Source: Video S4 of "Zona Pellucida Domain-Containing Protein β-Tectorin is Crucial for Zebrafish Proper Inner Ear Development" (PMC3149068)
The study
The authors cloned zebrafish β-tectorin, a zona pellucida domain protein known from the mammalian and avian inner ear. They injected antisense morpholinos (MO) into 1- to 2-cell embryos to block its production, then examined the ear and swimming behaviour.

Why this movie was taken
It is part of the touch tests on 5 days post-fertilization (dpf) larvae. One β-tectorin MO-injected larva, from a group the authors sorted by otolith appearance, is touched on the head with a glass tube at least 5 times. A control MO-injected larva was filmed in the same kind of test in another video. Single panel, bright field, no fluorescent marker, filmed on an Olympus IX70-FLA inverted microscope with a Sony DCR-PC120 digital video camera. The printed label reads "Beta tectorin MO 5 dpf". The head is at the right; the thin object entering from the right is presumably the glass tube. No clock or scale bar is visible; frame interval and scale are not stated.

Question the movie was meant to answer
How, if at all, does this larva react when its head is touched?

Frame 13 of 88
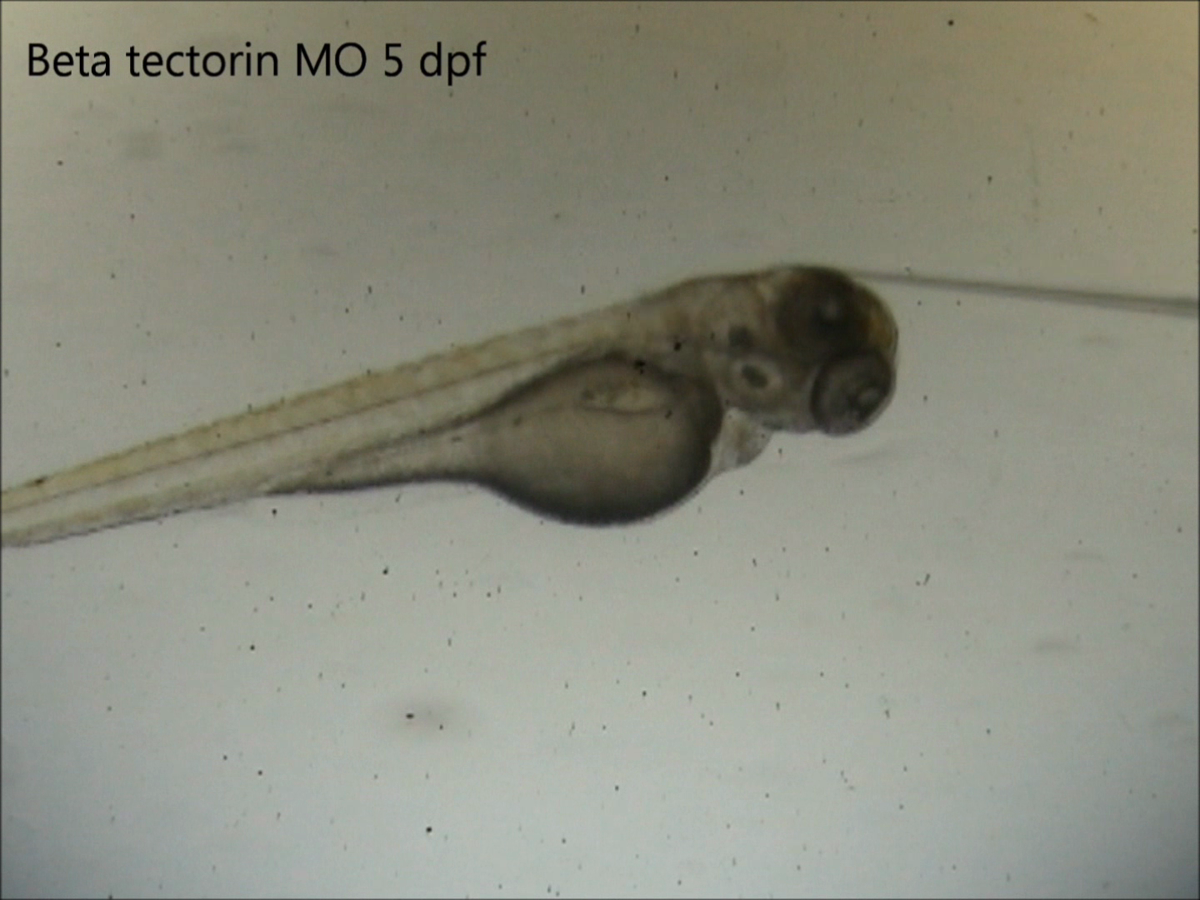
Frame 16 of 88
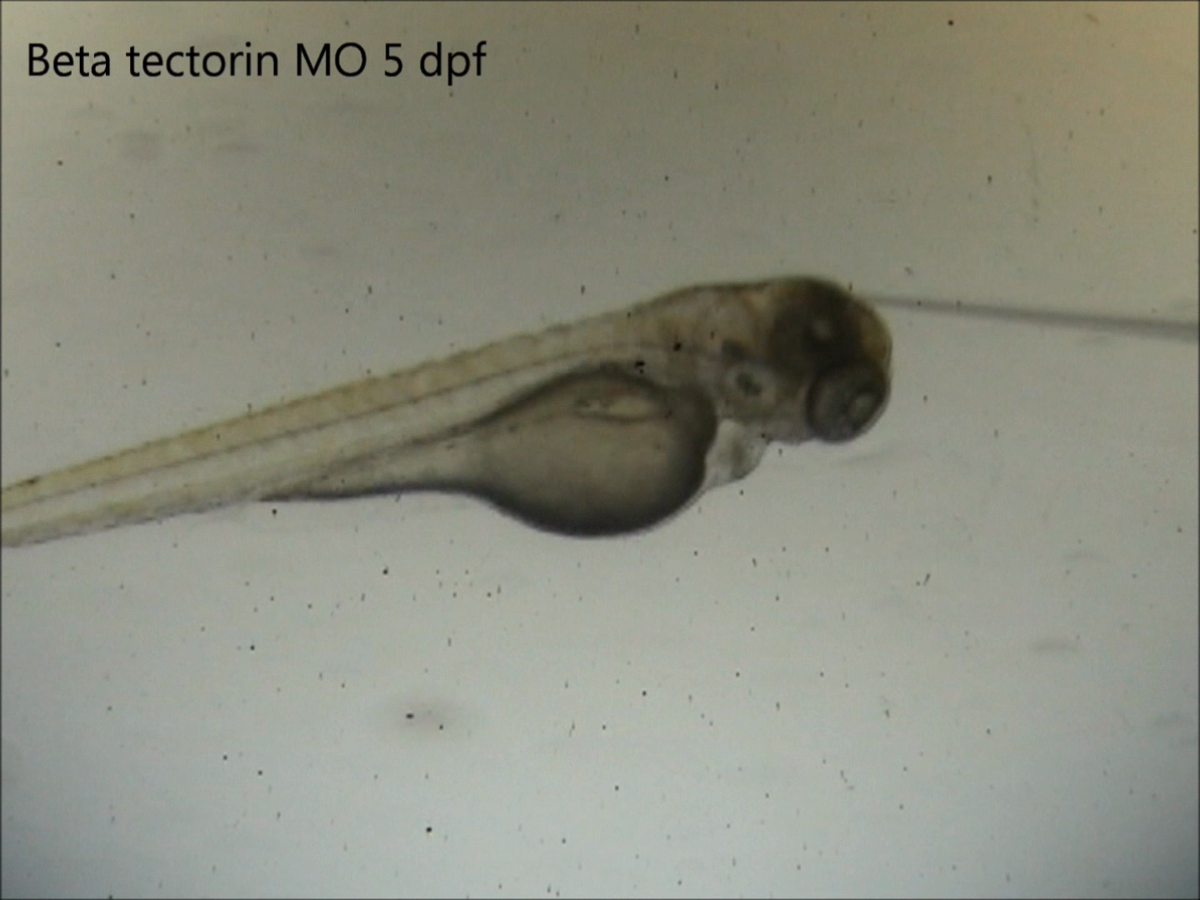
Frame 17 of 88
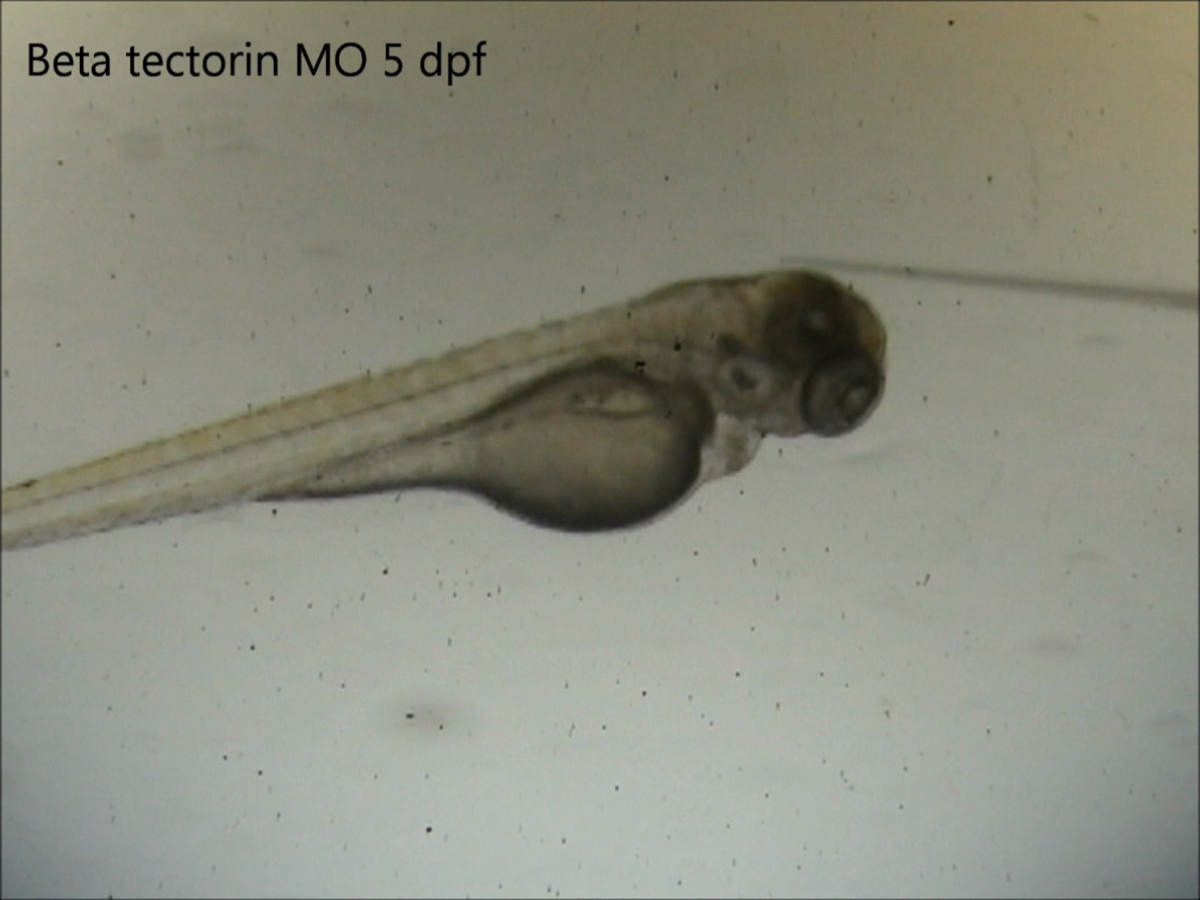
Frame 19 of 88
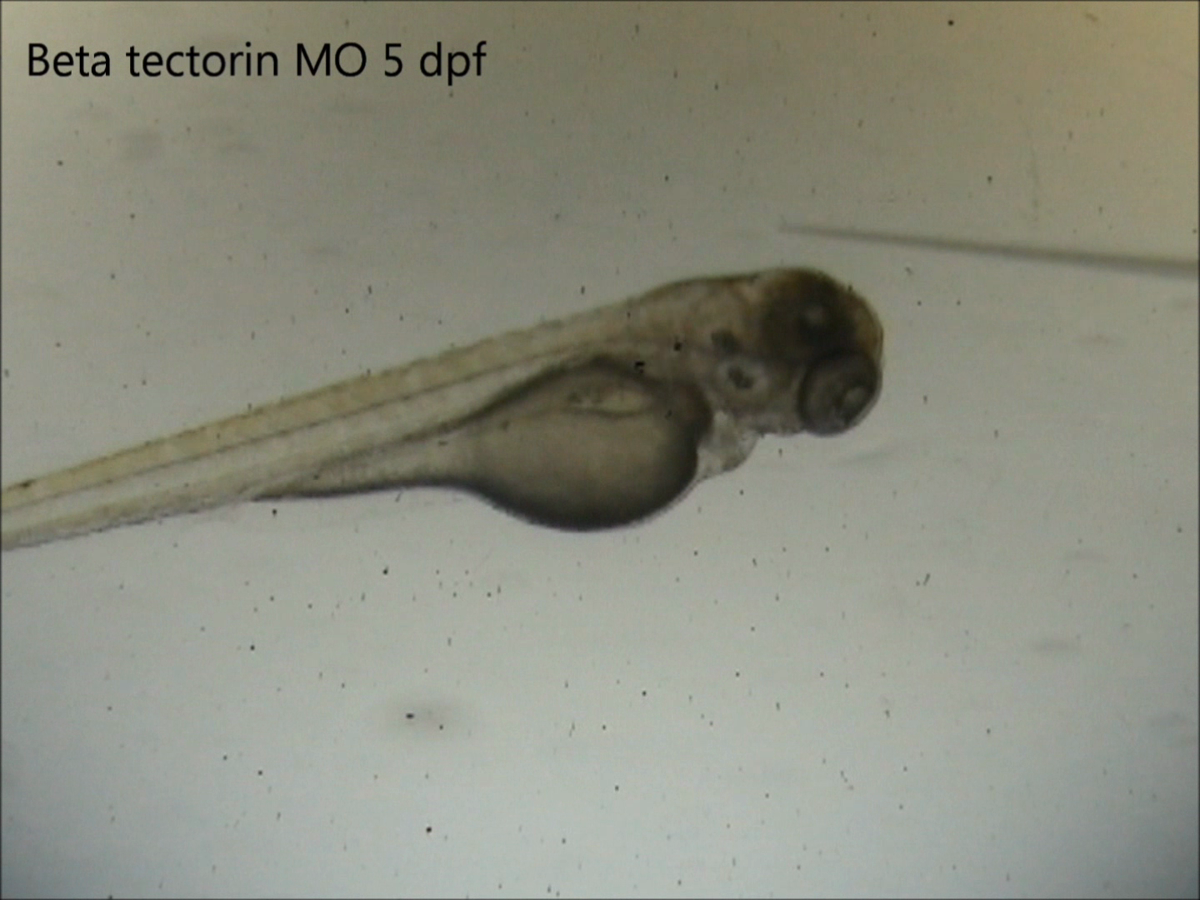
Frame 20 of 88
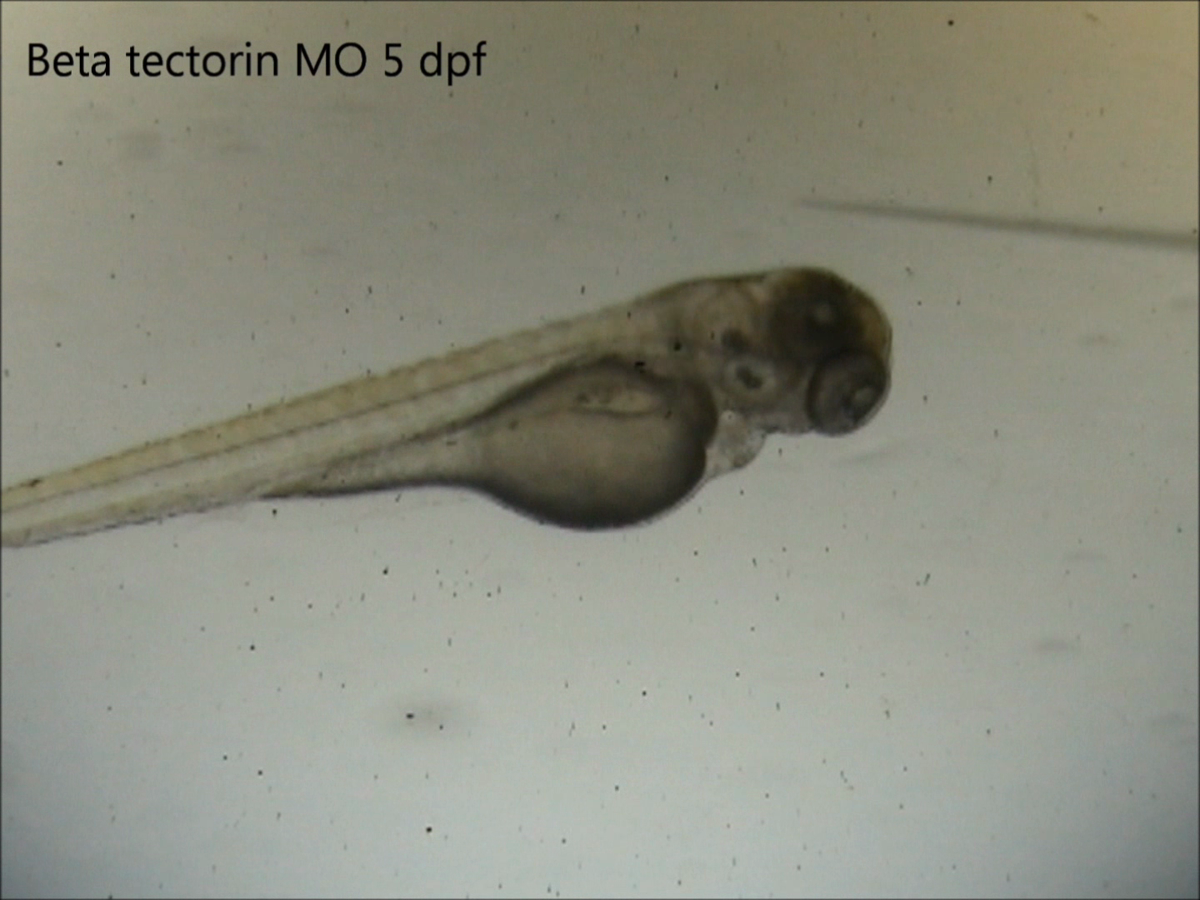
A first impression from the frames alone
Touches that visibly displace the head evoke no escape, although skin touch can bypass the ear. The frames show the head sinking under the tube at about frames 13-16 and 70-72, and again slightly near frame 75. It recovers as the load eases, with no body bend, swim or clear fin stroke. From established knowledge, trigeminal endings in head skin can drive hindbrain escape neurons without otolith input, so an otolith or tectorial-matrix defect alone should spare at least a bend. Inference: this larva has an additional fault, which could be sensory, central or muscular, or general weakness from delay or morpholino toxicity. A role for β-tectorin outside the ear is possible, but the movie gives no direct support for it.

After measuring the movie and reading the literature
Pushed larva does not flee, but rocks briefly
One fish larva with a damaged inner ear is pushed on the head several times without swimming away, but its body rocks back and forth for about ten frames after the two strongest pushes, and it looks underdeveloped, so the missing escape need not say anything about touch or about the gene.

First, what could not be tested: the tail tip is out of view, the frame rate is unstated, and there is no stage-matched control, muscle test or behavioural rescue. The cause of this larva's silence is therefore untested.

What is seen: in this one larva, 4 of 4 tracked pushes, two of them strong, evoke no escape and no visible bend. The eye sinks 10.8 px at frame 16 and nearly 17 px at frames 71-72, when the tube is lowest, while debris stays fixed.

But 'no response' says too much. After 2 of 2 strong pushes the larva rocks along its own axis, reversing every frame for about ten frames. The first bout goes on after the tube outline has left the head. In the second, the tube is still at or near the head, and the larva ends about 10 px further back. A short alternation precedes the first strong push, and none follows the small push at frame 45. Recoil or water movement is the simplest reading (inference): the body moves as one piece. A feeble swimming effort is not excluded, because a larva on its side bends partly out of the image plane.

The other movies set limits. One control turns and leaves within about two frames. Another fused-otolith larva swims away in S5 and a single-otolith larva swims in S7, judged by eye. So these ear defects do not always abolish the reaction, in line with the known trigeminal route from head skin to escape neurons (PMC6449028). The larva in S6 shifts mainly while the tube is against it.

S4 and S6 larvae carry a large yolk and no visible swim bladder, unlike the control. That fits delay or morpholino toxicity. Against it, the paper calls morphants normal at 72 hpf, otolith-less mutants also fail to inflate the swim bladder, and the viewing angles differ. Habituation or a push too slow to trigger is the main rival. A β-tectorin role outside the ear rests on a brain RT-PCR band, while larval staining is in the ear. An additional fault is plausible but not required.

The paper already states that fused-otolith morphants 'either did not respond' or swam briefly in circles. It attributes the behaviour to the ear; rescue and p53 controls were scored on otoliths. What remains is the rocking in one larva and a caution. High-speed film of the whole tail in stage-matched mutants and rescued larvae would decide.

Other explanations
(1) Ordinary variation, habituation, or a push too slow to trigger: about 25%. For: touch-evoked C-starts habituate quickly (PMC6449028), and the tube is close to or on the head from frame 1. Against: two strong pushes still gave no escape. Untested: no earlier touches or first response on film.
(2) Weak motor response present, the rocking being aliased tail beating: about 17%. For: follows 2 of 2 strong pushes, lasts about ten frames, outlasts visible contact in the first bout, and the larva ends about 10 px further back after the second; tail tip out of frame; larva on its side, so bends are partly out of plane. Against: moves along the axis as one piece, no visible bend, a short alternation at 11-13 precedes the strong push, and tail sharpness changes are too small to show out-of-plane bending. Water movement or elastic recoil would do the same.
(3) β-tectorin role in brain or touch pathway: about 5%. For: RT-PCR brain band. Against: larval in situ signal is in the ear; brain tissue could carry ear tissue (inference); S5 and S7 swim.
(4) Ear defect alone sufficient: about 3%. Against: S5, and the known trigeminal route.

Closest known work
Nearest: PMC3149068 itself (opened, passages): same larva, same no-response statement; it attributes behaviour to the ear. What is left as new is only the unreported 2-frame rocking in one larva and the caution about its visible state. PMC6449028 (opened, passages): head stimulation activates trigeminal neurons onto the Mauthner cell, apart from eighth-nerve input, and the response habituates; wild-type, 3-4 dpf, restrained. PMC6531356 (opened, passages): otolith-less mutants fail to inflate the swim bladder; no touch passage returned. PMC4360185 (opened, passages): otogelin and α-tectorin otolith-tethering mutants; cites the β-tectorin morphant for otoliths; no touch test in the passages. PMC6974483 (opened, passages): lhfpl5a mutants deaf and unbalanced; no touch test in the passages. PMC4675175 and PMC7506532 (morphant against mutant): seen in search only, not opened.

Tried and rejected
Drift or camera shake: rejected, debris fixed. Duplicated or out-of-order frames as source of the rocking: no exact duplicates, and tube position does not alternate with it in frames 17-26. Tube dragging the head through the whole first bout: rejected from frame 18 in the image plane, height unknown; not rejected for the second bout. Some trunk and tail patches locked onto dust and were dropped. Frame rate from the heartbeat: only about two slow cycles, not reliable. Tail sharpness for out-of-plane bending: changes too small to decide. Calling the pale flap a fin: rejected on zoom.

